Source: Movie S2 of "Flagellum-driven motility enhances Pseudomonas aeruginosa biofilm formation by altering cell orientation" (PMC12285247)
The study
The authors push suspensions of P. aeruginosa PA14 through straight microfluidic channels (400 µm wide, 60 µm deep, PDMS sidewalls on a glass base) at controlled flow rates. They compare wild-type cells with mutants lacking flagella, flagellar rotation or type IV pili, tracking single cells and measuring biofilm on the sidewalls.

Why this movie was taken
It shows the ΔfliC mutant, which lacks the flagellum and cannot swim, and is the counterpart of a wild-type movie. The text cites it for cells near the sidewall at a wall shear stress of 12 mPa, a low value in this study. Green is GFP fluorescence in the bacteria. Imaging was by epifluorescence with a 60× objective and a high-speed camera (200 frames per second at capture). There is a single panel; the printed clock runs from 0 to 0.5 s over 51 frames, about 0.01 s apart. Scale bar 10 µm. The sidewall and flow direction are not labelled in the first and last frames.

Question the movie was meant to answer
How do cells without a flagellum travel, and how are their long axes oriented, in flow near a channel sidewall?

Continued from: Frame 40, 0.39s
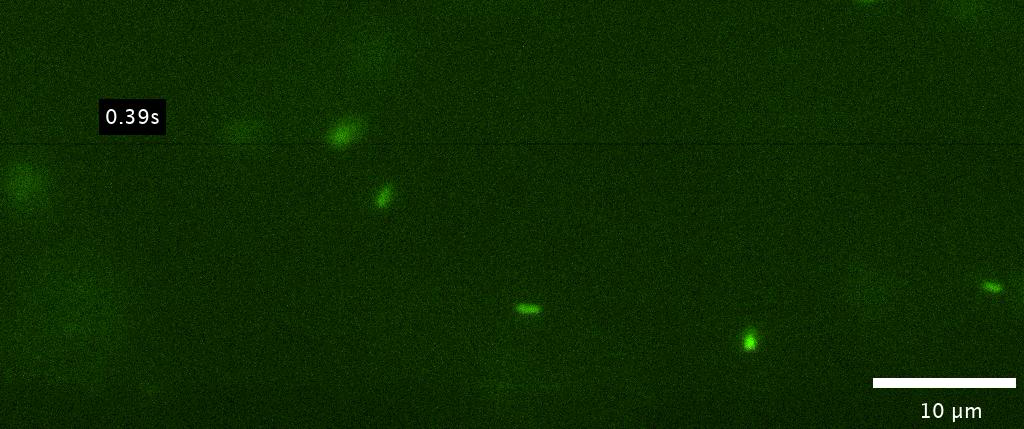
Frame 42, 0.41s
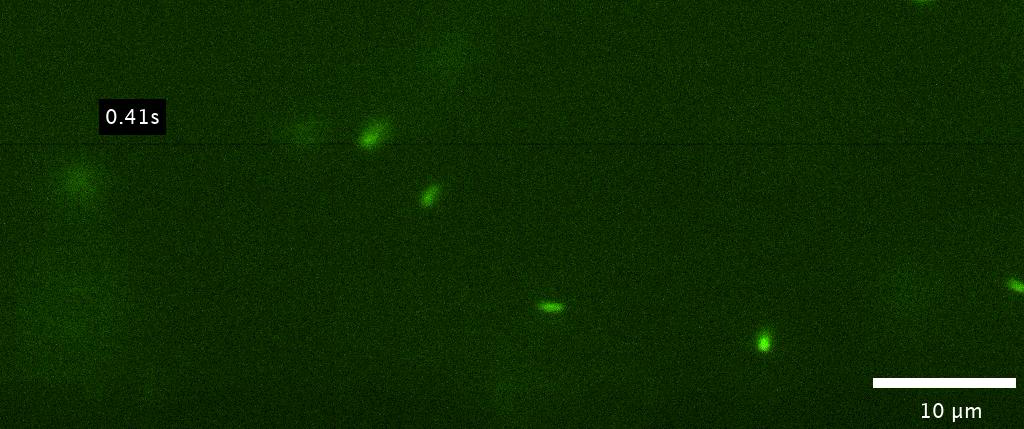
Sidewall shear probably keeps tipping the faint crosswise cell toward the flow. Its lean falls further, from about 62° to 55°, still with the wall-distal end leading. A 12 per second shear should turn a short rod at this angle by about 9–10° in 0.02 s, so two successive intervals now agree in sense and roughly in size with a Jeffery orbit. Brownian turning of similar size still prevents certainty. The leading rod also turns in the shear sense as it is carried out of view at about 85 µm/s, steepening from about 13° to just over 20° off the flow line; that is more than shear alone should give a nearly aligned rod, so noise probably helped it out of alignment.

The brighter blurred cell, tilted in the same sense as the faint one, steepens from about 33° to 45°, against sidewall shear. Thermal noise, shear through the depth, or its blur could explain that. The trailing rod stays nearly aligned and the compact cell nearly crosswise.

Transport barely changes: the compact cell makes about 50 µm/s, the trailing rod 79, the blurred cell 100 and the faint cell 160. The faint cell's return from 140 supports treating that dip as measurement scatter or Brownian steps.

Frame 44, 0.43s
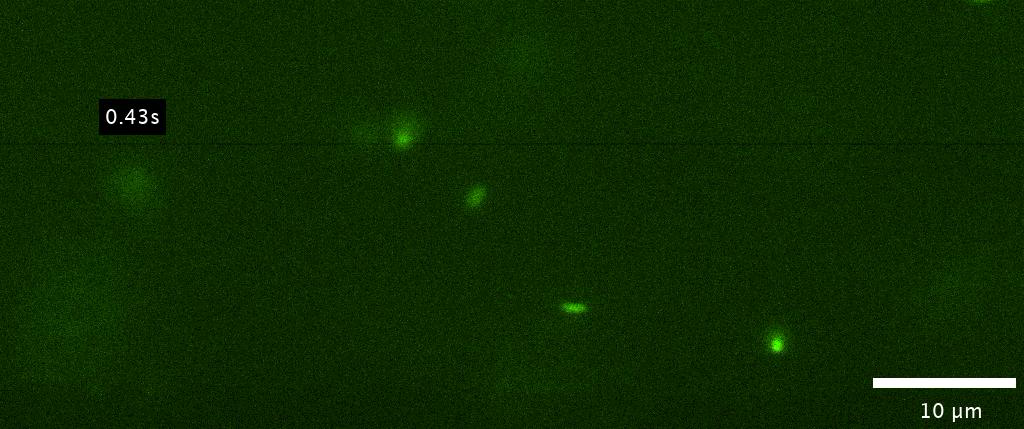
Shear through the depth is probably turning the brighter blurred cell. It swings steadily from about 45° to roughly 65–70° off the flow line, continuing the turn against sidewall shear. One end now forms a compact spot while the wall-distal end spreads into a haze, so the cell probably slopes through the depth with only its wall-proximal end near focus. Its low speed, about 110 µm/s for its distance from the sidewall, suggests the hazy end reaches into still slower fluid near the floor or ceiling and is being held back. Brownian turning could contribute, and the sign of the tilt is not resolved.

The faint crosswise cell hardly leans further, staying near 55°. It broadens and dims without shortening, so it is probably drifting away from focus; its Jeffery-like turn does not clearly continue.

Otherwise transport is unchanged: the compact cell makes about 43 µm/s, the nearly aligned trailing rod 82 and the faint cell 160. The leading rod has left view.

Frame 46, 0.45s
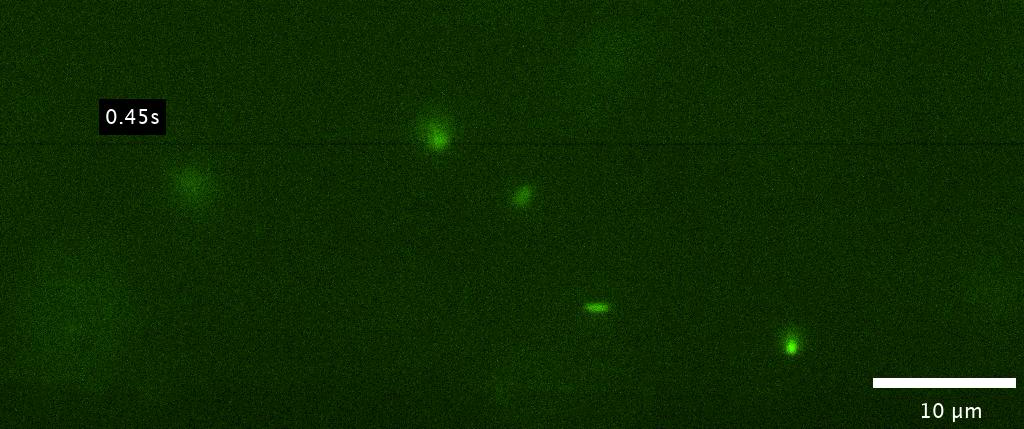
Flow carries these passive cells on at little-changed speeds, but the brighter blurred cell's rotation has become harder to read. Its hazy wall-distal end seems to swing from downstream of the compact wall-proximal spot to slightly upstream, which would take the cell past crosswise, against sidewall shear. Slower fluid near the floor or ceiling could hold that end back. However, a very diffuse cell just behind it closes in and merges with its glow, so some of this swing may be overlap rather than rotation; the depth-shear explanation remains only a possibility.

The wall-side compact cell also keeps a sharp wall-proximal end and a faint distal haze, so it probably slopes through the depth while nearly crosswise. The trailing rod lies within a few degrees of the flow, and the faint cell stays near 55°, dimming further, with no renewed Jeffery-like turn.

The compact cell makes about 52 µm/s, the rod 82, the blurred cell 118 and the faint cell 160. Another blurred cell, barely farther from the wall than the faint one, makes about 200, again implicating depth.

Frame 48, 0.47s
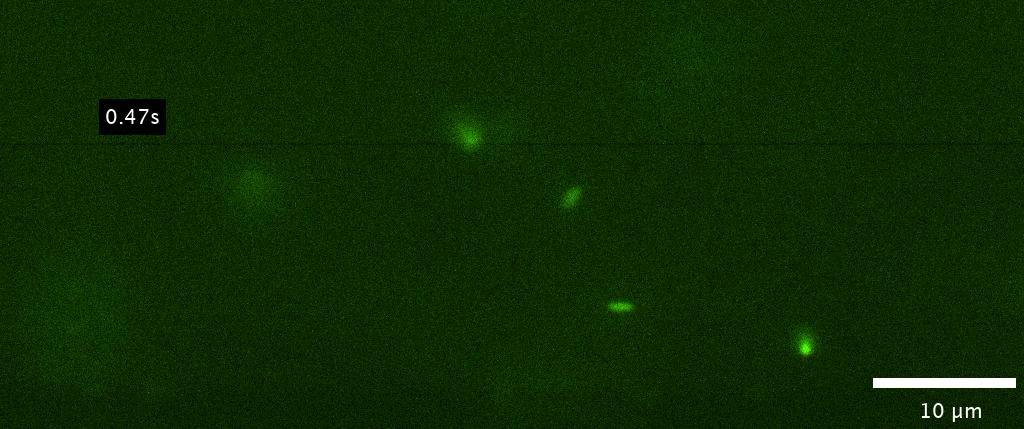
Shear through the depth, or Brownian turning, now seems a better explanation for the brighter blurred cell's rotation than overlap. The very diffuse cell whose glow merged with it now shows as a haze just ahead, so it has probably overtaken. Yet the blurred cell's own hazy wall-distal end still trails upstream of its compact wall-proximal spot, leaning further back than before. That suggests the cell really has swung past crosswise, against sidewall shear, and weakens my earlier caution about overlap. Its speed of about 110 µm/s still fits slower fluid near the floor or ceiling holding that end back.

The faint cell rounds up briefly, then lengthens and sharpens again near 55°, so it probably tipped back toward the focal plane without a lasting Jeffery-like turn. The trailing rod stays nearly aligned and the compact cell nearly crosswise.

Transport changes little: the compact cell makes about 50 µm/s, the rod 82 and the faint cell 170. A blurring cell at almost the same distance from the sidewall makes about 220.

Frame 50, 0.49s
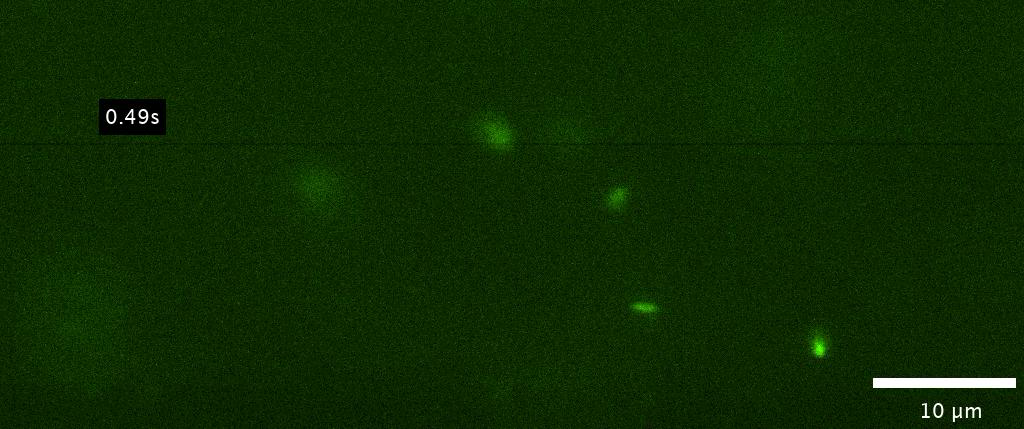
Flow alone still accounts for how these motorless cells travel, while their axes keep turning in three dimensions without settling into a shared alignment. The blurred cell's wall-distal end stays upstream, leaning back some 40° off the flow line, but its turn against sidewall shear has nearly stopped: it gains only a few degrees. Its sharper wall-proximal spot fades into a more even blur, so the cell is probably moving away from focus or levelling out.

The compact cell has crept slightly past crosswise, its hazy wall-distal end now a few degrees upstream of its sharp wall-proximal end. That is also against sidewall shear, and slower fluid near the floor or ceiling could be holding that end back in the same way, though Brownian turning remains possible.

The faint cell dims and rounds up again, probably tipping through the depth, so its sharpening near 55° was brief. The trailing rod dips its downstream end to about 6° toward the inferred wall, the sense sidewall shear predicts but more than it should supply alone.

Speeds hold at about 46 µm/s for the compact cell, 82 for the rod and 160 for the faint cell. None of these tracked cells has stopped, but half a second is too short to judge attachment or a full tumble.

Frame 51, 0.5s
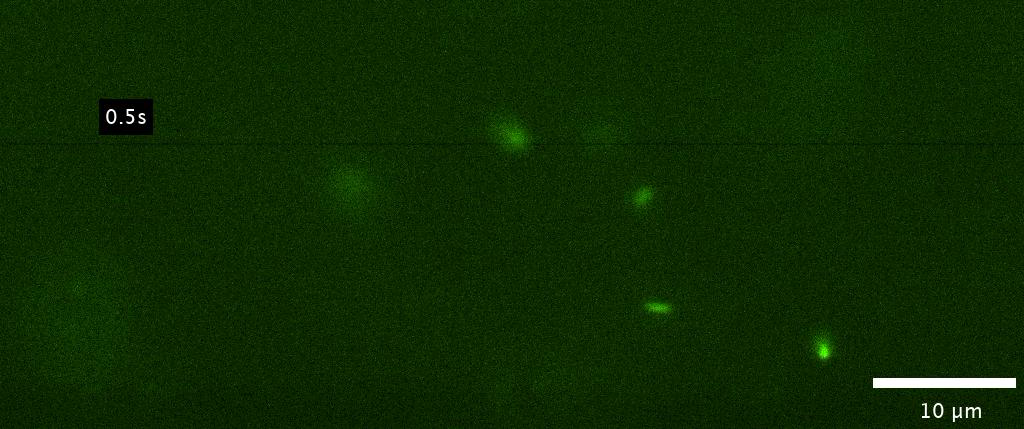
Flow ends the movie still carrying these motorless cells in one direction, ranked by sidewall distance and depth, with no common orientation. In about 0.01 s the compact cell nearest the inferred wall advances 0.3–0.4 µm, the trailing rod 1.0 µm, the brighter blurred cell 1.1 µm and the faint cell 1.7 µm. A defocused cell almost level with the faint one covers 2.4 µm, again pointing to depth. These steps fit the earlier speeds, given the clock's rounding.

The rod stays about 7° off the flow, the compact cell slightly past crosswise, and the faint cell near 45–50°. The blurred cell still leans back upstream and its wall-proximal spot stands out again, so its evening-out was not a lasting levelling.

The most diffuse cell barely moves, so attachment to the floor or ceiling remains possible. Overall, shear probably biases rotation while Brownian turning scatters it, but half a second cannot establish a steady orientation distribution.

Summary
Without FliC, these cells have no flagellar thrust, so flow carries them while shear and Brownian motion turn them. From 0 to 0.5 s every well-tracked cell moved downstream without pausing or reversing. The compact cell nearest the inferred sidewall travelled about 22 µm (43 µm/s), and the trailing rod, 3 µm farther out, about 44 µm (87 µm/s). From 0.31 s, a faint cell roughly 11 µm farther out than the compact one moved at about 160 µm/s. That gives a gradient near 11 per second, close to the 12 expected if the medium is water-like. The background dims along a line about 3 µm beyond the compact cell, which fits a sidewall there. Depth also mattered: a blurred cell farther from the sidewall than the faint one made only about 105 µm/s, while a defocused cell only about 7 µm from that line made about 165, twice what 12 per second allows. The match to 12 therefore probably holds only near the focal plane.

Orientation stayed mixed. The compact cell lay crosswise by 0.1 s, leaned to about 64° by 0.14 s and 51–57° near 0.3 s, then turned back against sidewall shear to just past crosswise by 0.5 s. The trailing rod stayed within about 15° of the flow after 0.07 s; the leading rod aligned from 0.25 to 0.33 s, then tilted to just over 20° as it left. The blurred cell turned through roughly 130° against sidewall shear between 0.3 and 0.5 s. The faint cell turned the expected way, from about 97° at 0.33 s to 54° at 0.4 s. Brownian turning, and probably depth shear, therefore act alongside sidewall shear.

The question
The movie answers the travel part fairly clearly. Cells without a flagellum move with the flow at speeds set by sidewall distance and depth, as comparing 0, 0.17, 0.31 and 0.5 s shows. Orientation is answered only partly. Cells share no common alignment: at 0.5 s the trailing rod lies within about 10° of the flow, the compact cell slightly past crosswise and the faint cell near 45–50°. In theory, elongated bacteria in a Jeffery orbit spend more time parallel to flow [PMC12846803], and the rods' lingering there at 0.31 s, with the trailing rod again at 0.41 s, fits that. However, few cells were sharp, no full tumble was followed, and the sidewall is not labelled. Whether wild-type cells differ needs the companion movie.

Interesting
First, the compact and blurred cells both turn against sidewall shear, about 45° and 130°, and in both the wall-distal end becomes hazy. Each probably slopes through the depth, and slower fluid near the floor or ceiling could hold the distal end back. My confidence is low to moderate, because two cells could agree by chance and the direction of slope is not resolved. Three-dimensional tracking of many cells, with fixed cells as controls, would test this.

Second, tracked cells barely cross streamlines. The trailing rod ends about 0.1 µm sideways from its start after 44 µm downstream, while the leading rod wanders about 0.7 µm toward the wall and then 0.9 µm back. Steps under 1 µm, with no shared direction, are what Brownian motion should give. Cells without flagella may therefore reach sidewalls slowly, mainly by diffusion; theory for swimming bacteria attributes their spreading to motility rather than thermal motion [PMC12846803]. The small shift is clear, the consequence moderately likely. Comparing lateral displacement and wall-arrival rates with wild-type and paralysed-flagellum cells would test it.

Third, the most diffuse glow keeps its place throughout, and fainter fixed glows lie along the dimming line at the inferred sidewall. They could be cells attached to channel surfaces, perhaps by pili, or fixed background. Confidence in attachment is low; refocusing, longer imaging and a ΔfliC mutant also lacking pili would separate these.

